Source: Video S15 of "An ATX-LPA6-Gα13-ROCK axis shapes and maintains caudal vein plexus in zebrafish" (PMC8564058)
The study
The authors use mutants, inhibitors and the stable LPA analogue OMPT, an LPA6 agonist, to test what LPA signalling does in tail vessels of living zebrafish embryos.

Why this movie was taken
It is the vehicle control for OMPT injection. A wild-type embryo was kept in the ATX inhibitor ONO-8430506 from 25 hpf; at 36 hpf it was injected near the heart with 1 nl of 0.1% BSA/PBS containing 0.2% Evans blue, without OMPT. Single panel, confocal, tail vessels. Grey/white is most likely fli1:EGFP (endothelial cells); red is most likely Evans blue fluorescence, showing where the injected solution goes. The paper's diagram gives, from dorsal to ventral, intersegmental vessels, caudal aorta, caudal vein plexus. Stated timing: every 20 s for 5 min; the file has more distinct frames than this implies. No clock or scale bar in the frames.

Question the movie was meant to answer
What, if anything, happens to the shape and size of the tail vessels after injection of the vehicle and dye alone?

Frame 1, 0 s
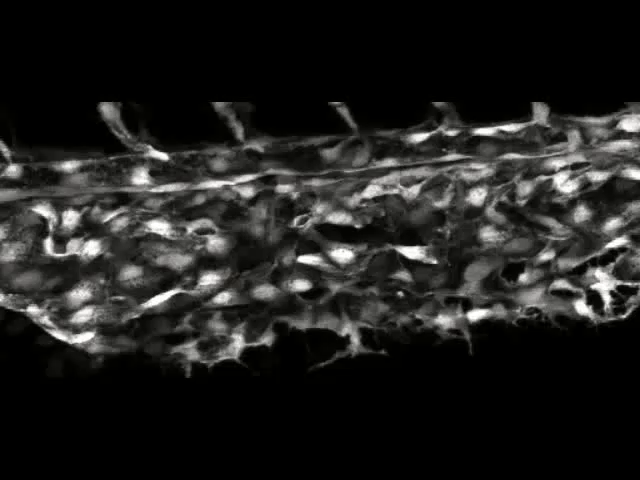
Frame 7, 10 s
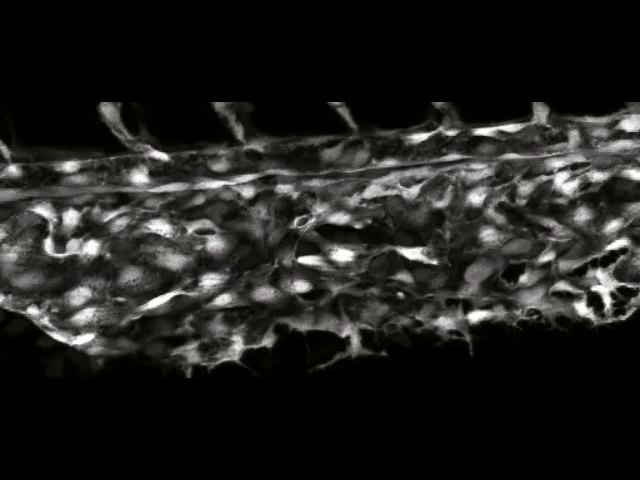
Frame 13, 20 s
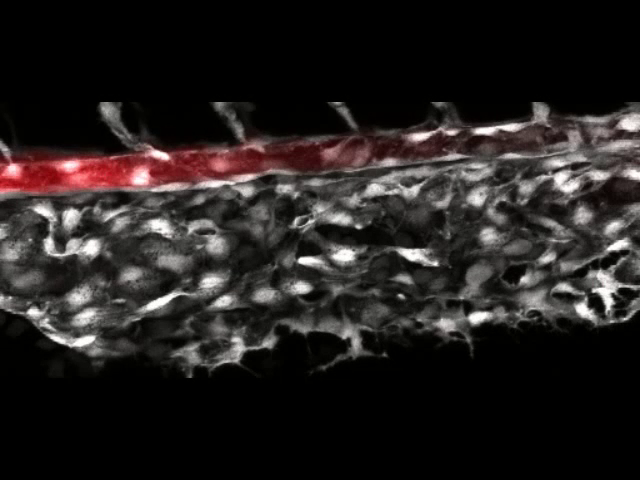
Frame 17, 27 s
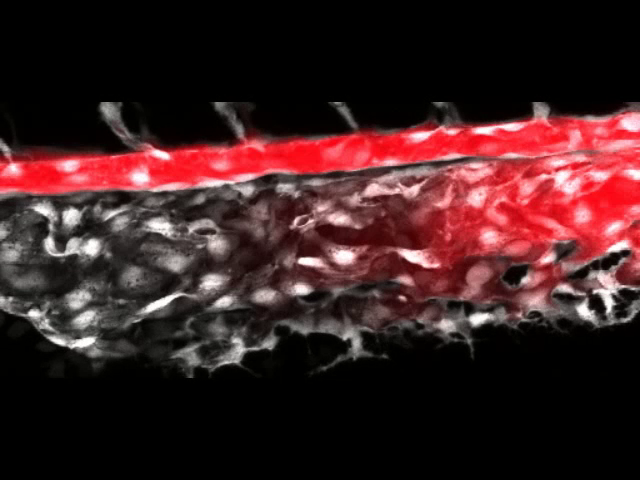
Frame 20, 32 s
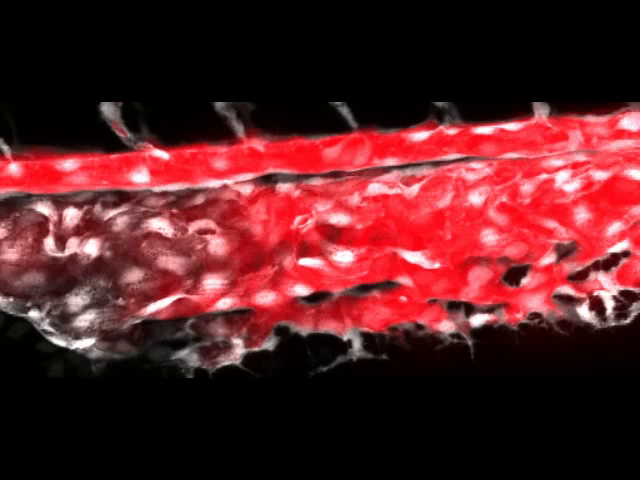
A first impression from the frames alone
The venous plexus widens before dye arrives, peaks at about 6%, and recovers over minutes while the artery keeps its calibre. Seen: ventral-edge cells move outward together from the first image step, before Evans blue is in the plexus, and depth returns to within about 1% by 295 s without an overshoot. Inference: a compliant venous bed is loaded by injected volume or by returning flow, then relaxes. The recovery is much slower than the rise, so it could report venous wall viscoelasticity or fluid loss. With ATX inhibited this may be a passive readout of endothelial stiffness that LPA tone normally sets. Tilt of the embryo or flow recovering after handling remain alternatives.

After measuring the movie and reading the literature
Tail vein sac swells briefly after control injection
In one zebrafish embryo injected near the heart with dye in buffer, the enlarged tail vein network deepened by about 7% and then slowly returned to its starting size while the neighbouring artery did not widen, probably because a soft vein passively takes up extra or backed-up blood, although another control embryo did the opposite.

What cannot be tested comes first: there is no uninjected or sham embryo, graded volume, heart or pressure record, or full z-stack. The only other vehicle embryo opened goes against a general rule.

In this embryo the vein plexus does deepen and recover. The ventral edge moves outward from the first image step, while the artery floor and intersegmental vessels shift slightly the other way. Depth strain peaks at 7.0% and ends at 0.4%, with under 1% along the tail; a bootstrap fit and edge segmentation agree. The artery does not widen during the rise, though it later drifts by up to 2.7 px.

Two corrections. Only part of the rise precedes dye: strain is 2.5% when dye enters the artery and 3.5% when it enters the tailward plexus; at the heartward end 4.2 of 6.5% precedes local dye. And Figure 6A labels consecutive images 20 s apart, making the movie about ten minutes long.

Of five other movies, two widen clearly. With ATX inhibitor plus OMPT (S16) the plexus gains 6.7% before any dye is visible, then constricts. With Rockout (S20) it gains about 2.6%. The receptor mutant (S18) gains at most 1.6%, and none by edge segmentation. OMPT alone (S14) constricts at once. The vehicle embryo without ATX inhibitor (S13) narrows by 10.4% and partly recovers, so among vehicle embryos widening is 1 of 2.

The likeliest account for the widening embryos is passive filling of a compliant vein, by injected volume or by blood backing up while the heart recovers. The S16 timing shows that injectate reaching the tail is not the trigger. Heartward relaxation first and a small estimated volume (about 0.2 nl, width assumed) fit. S13 shows that added volume alone does not set the sign; its brisk dye transit suggests flow state matters, but anatomy, ATX activity and chance differ too. Tail rolling remains the main rival. Wall stiffness set by LPA is untested.

The paper reports constriction only and plots a 300 s/0 s ratio. Its displayed 0 s falls after some widening; any bias is a few percent, small beside the OMPT effect. Its legends say vehicle shrinkage is 'never observed', while the text says 'less'; S13 fits the text. The nearest opened papers give the venous-compliance principle and a slow, opposite response of tail vessels to tricaine. What is left as new is a small minute-scale transient, seen clearly in three embryos.

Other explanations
1) Tail roll or settling after needle withdrawal, about 20%. For: ISVs shift 1-2 px in S15 and about 3 px in S16, about 6 px axial drift; mid-wall cells move somewhat more than a purely linear strain predicts; S13 moves the opposite way, as random posture changes could. Against: axial drift has a different time course, strain is graded and reverses fully, artery calibre does not scale with depth, and 7% from rotation needs a large angle. No z-stack to settle it. 
2) Active relaxation or contraction of endothelium by mechanical stimulus, anaesthetic or vehicle, about 10%. For: S13 vehicle contraction; the paper itself says shrinkage was 'less' in that control. Against: S15/S16 rise begins before dye reaches the plexus; a small rise occurs with Rockout. 
3) Growth or inhibitor swelling, about 3%: complete reversal speaks against it. 
4) Display, bleaching, bleed-through or compression, about 2%: cells move at high NCC, before dye. 
5) Plasma loss as main cause of recovery, about 5%: red haze outside rises to image 11-13, but later falls while the vein still shrinks, and may be out-of-focus light.

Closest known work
PMC8564058 (opened): same movie; reports constriction, not widening. PMC12644377 (opened), nearest in principle: review of mean circulatory filling pressure, veins as the most compliant bed, volume distributing by compliance at zero flow; human physiology, no embryo data. PMC11632009 (opened), nearest in vessel: two hours of tricaine at 48 hpf makes tail artery and vein diameters smaller; slower and opposite in sign. PMC11848543 (abstract only): angiotensin II injected at the 1-cell stage enlarges the aorta at 5 dpf; different. Left as new: a reversible, minute-scale deepening of the embryonic tail vein plexus after injection, without matching arterial widening. No report found in eight searches of open-access titles and abstracts.

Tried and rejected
Rigid shift and brightness artefact as the whole effect. Title claim 'before dye' for the whole rise. My first reading of S13 as flat was wrong: three point tracks included a failed one (NCC 0); the 104-point fit, edge trace, direct matching to image 0 and the frames show transient narrowing (one of three ventral patches, at x=450, did not follow). Limits of method: single-point tracks fail in S16 and S14, the first S16 tip track gave a false -6%; the strain fit is meaningless in S16 after about image 6, giving +28% while the edge shows constriction. Positive control: edge segmentation finds OMPT constriction, more than 80 px in S16 and over 30 px in S14.

